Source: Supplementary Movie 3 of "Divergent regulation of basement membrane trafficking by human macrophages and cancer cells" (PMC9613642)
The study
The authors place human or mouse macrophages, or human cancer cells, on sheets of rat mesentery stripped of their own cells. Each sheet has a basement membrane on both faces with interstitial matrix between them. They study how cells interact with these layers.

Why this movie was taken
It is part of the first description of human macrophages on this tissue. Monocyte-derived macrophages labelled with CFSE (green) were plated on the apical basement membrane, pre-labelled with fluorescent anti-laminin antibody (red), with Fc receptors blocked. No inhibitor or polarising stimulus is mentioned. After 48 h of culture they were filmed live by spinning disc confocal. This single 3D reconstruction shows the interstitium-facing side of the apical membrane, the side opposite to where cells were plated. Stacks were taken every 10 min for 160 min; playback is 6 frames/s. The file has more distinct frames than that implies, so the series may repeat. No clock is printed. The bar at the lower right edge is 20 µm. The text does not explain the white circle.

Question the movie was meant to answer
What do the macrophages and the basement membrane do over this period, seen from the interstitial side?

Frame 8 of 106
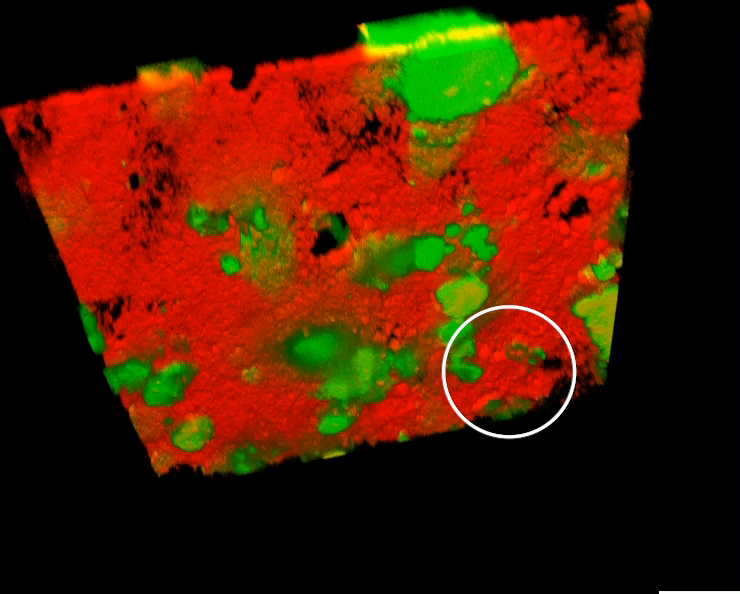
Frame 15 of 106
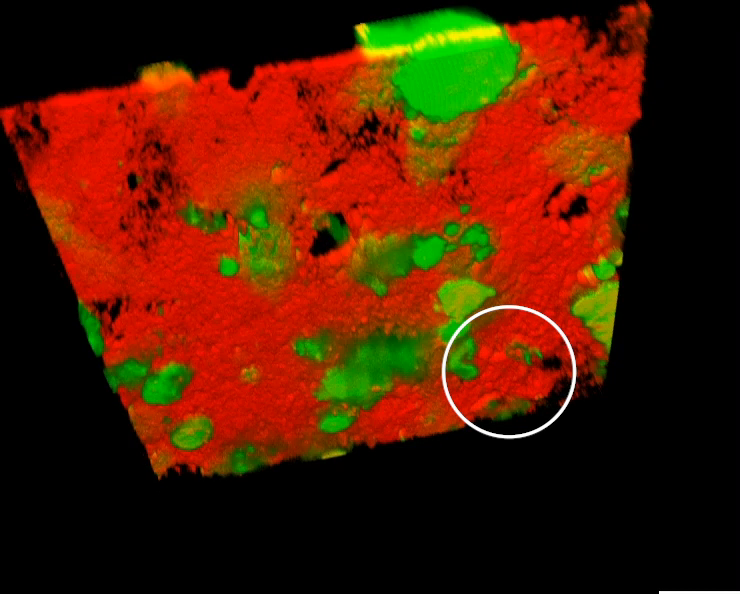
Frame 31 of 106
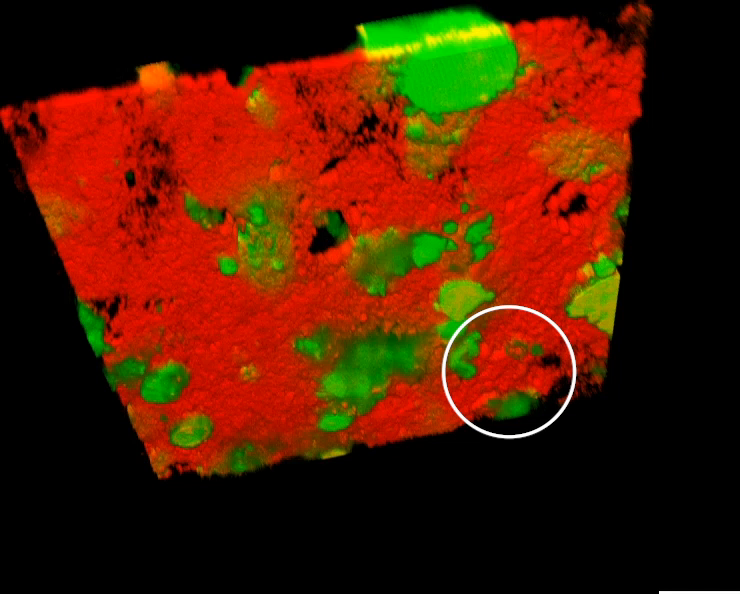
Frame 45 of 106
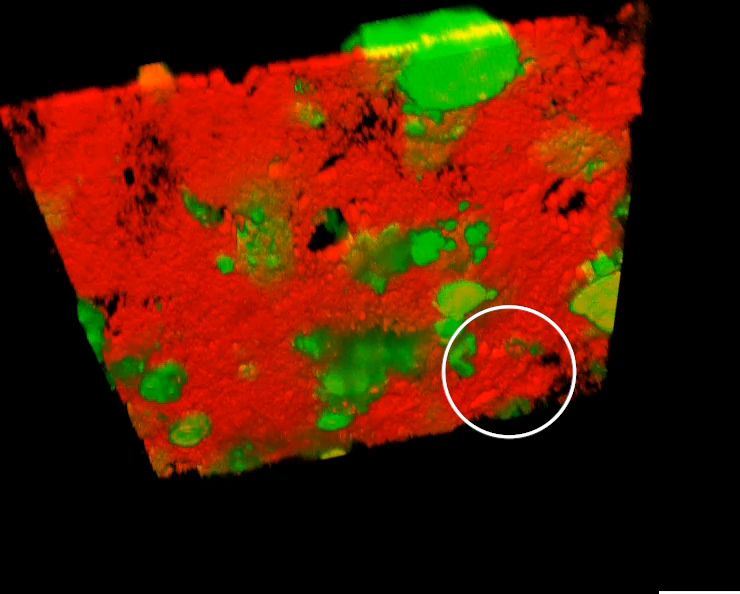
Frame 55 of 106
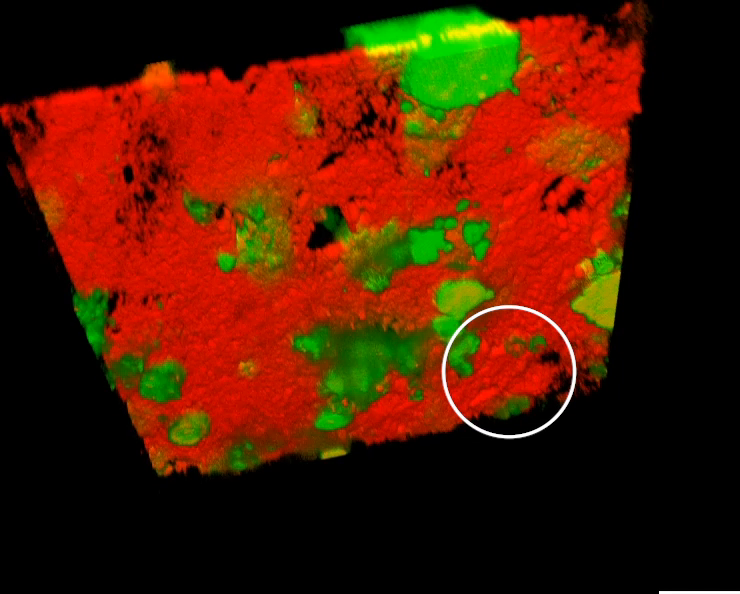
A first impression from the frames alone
A transient cell may arrive, spread, move back and leave, possibly on the interstitial side. Frames: a soft mound appears at frame 8, a broad CFSE signal lies nearer the circle from 15 to 59, a smooth oval sits back near the first site at 61 to 70, and it is gone at 75. Afterwards the sharp lobe, mixed patch and gap cluster resemble frame 1. Laminin and gaps beneath are hidden while the soft signal is present. Inference: one separate motile cell visiting and leaving explains this more simply than an anchored cell redistributing its body. Because it hides laminin in a view from the interstitium, it may lie in front of the sheet, which would mean a crossed macrophage and would change the notes' reading of a body behind the membrane.

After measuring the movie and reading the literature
Macrophage-sized green body visits the membrane, then vanishes
In one movie, one soft green signal the size of a macrophage hid part of a membrane for about 90 minutes, changed position twice and was gone, leaving the membrane under its last position unchanged; which side it was on is likely but not proven.

Depth cannot be measured here: the movie is one fixed view without slices, and the cells share one dye. What follows about side and identity is inference from one event in one movie.

Human macrophages were plated on one face of a basement membrane and viewed from the opposite, interstitial face. The first reader saw a soft green body arrive, spread, move back and leave. The signal is real. The file is one pass of sixteen 10-minute states, and the body is present in ten. It appears at 10 min over a sharp lobe, lies nearer the circle from 20 to 80 min, sits as an oval to the left of the lobe at 90 and 100 min, and is absent at 110 min. It is about 21 µm across and made two steps of about 18 and 21 µm on an approximate mapping. Laminin loss is alike at 10 and 90-100 min (640-681k) but lower between (315-512k), so one single body is likely, not proven.

Laminin was hidden, not removed. At the oval site red fell from 185 to 11 and returned to 195, with the original texture (0.88 across the visit, 0.24 during it). Gaps nearby were masked for the same period and should not be read as closing.

Which side? The worry was that bright cells behind the sheet blot out laminin. Of 15 plated-side bodies mapped from Fig. 1f, 10 leave laminin visible, including the brightest, at green similar to the oval's. Five do not: one cell that visibly spans the sheet, two at the edge, and two (C, E) on sharp green lobes. Those two may be breaching cells, but I cannot show that, and they weaken the control. Soft edges (18-51 px against 5-17 px) say the body was out of focus. I put the interstitial side at about 70%, and a live, crossed macrophage at about 45%. Blurred light from a plated-side cell, a loose body, or a process of the anchored cell remain open. 'Leave' means leaving the rendered slab; return through the sheet is untested.

The paper does not describe the event. It says lateral changes are small, and its outlines show no such oval. In review the authors could not say whether protruding macrophages retreat. Crossed macrophages are among its main results, and leukocytes have been filmed beneath a matrix layer in zebrafish. This is a single possible instance of a known behaviour. Orthogonal slices at 10, 60 and 90 min would settle the side.

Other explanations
1. Plated-side rounded or floating cell whose out-of-focus light smears through the sheet (about 22%). For: soft edges; cells are plated there; 2 of 15 plated-side bodies inside the sheet (C, E) coincide with strong hiding. Against: 10 of 15 leave laminin visible at similar green. Not excluded.

2. Loose or dying cell, or debris, on the interstitial side, shifted passively (about 18%). For: smooth oval, sudden steps, no entry or exit track. Against: stays within about 6 µm for 60 min.

3. Anchored cell (sharp lobe plus mixed patch) extending and withdrawing a large process (about 11%). For: the 10 min mound is centred on the lobe, whose bright area falls to 507 px by 20 min; the paper reports protrusions. Against: at 90-100 min the oval lies beside a sharp lobe, and the whole signal is displaced.

4. Local laminin loss or tearing (<2%). Against: same texture returns at the oval site.

5. Rendering or stack fault (about 2%). Against: local; sharp neighbours and plain laminin unaffected.

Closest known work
PMC9613642 (source, opened; nearest): same system and, apparently, same field; reports crossed macrophages in the interstitium and live passage through gaps. Left as new: one soft body that shifts laterally by about 20 µm twice and leaves; not a return across the sheet.

PMC6581915 (opened in passages): zebrafish macrophages and neutrophils breach the basement membrane zone; a video shows neutrophils moving along the underside of the collagen I layer. Same: leukocytes moving beneath a matrix sheet. Differs: in vivo, neutrophils in that video, no visit and departure by a human macrophage.

PMC8115330 (search opening only, not opened): zebrafish macrophages change shape while migrating through matrix; no basement membrane sheet mentioned. Five searches gave nothing closer.

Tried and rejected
First tracking cut the ROI too high and missed most of the mound; repeated. First Fig. 1i mapping had errors up to 62 px; refitted, steps changed little (16 to 18, 22 to 21 µm). First renderer control used 3 hand-placed boxes (2 clear haze, 1 with 11% hidden); it overstated the case, and the 15-body version lowered my confidence in the interstitial side from 80% to 70%. The movie's scale bar is cut by the frame edge, so scale came from Fig. 1i. A field-wide search for similar soft transients was dominated by ordinary shape change at 0-20 min and gave no second clear event. Speed was not compared with published macrophage speeds.

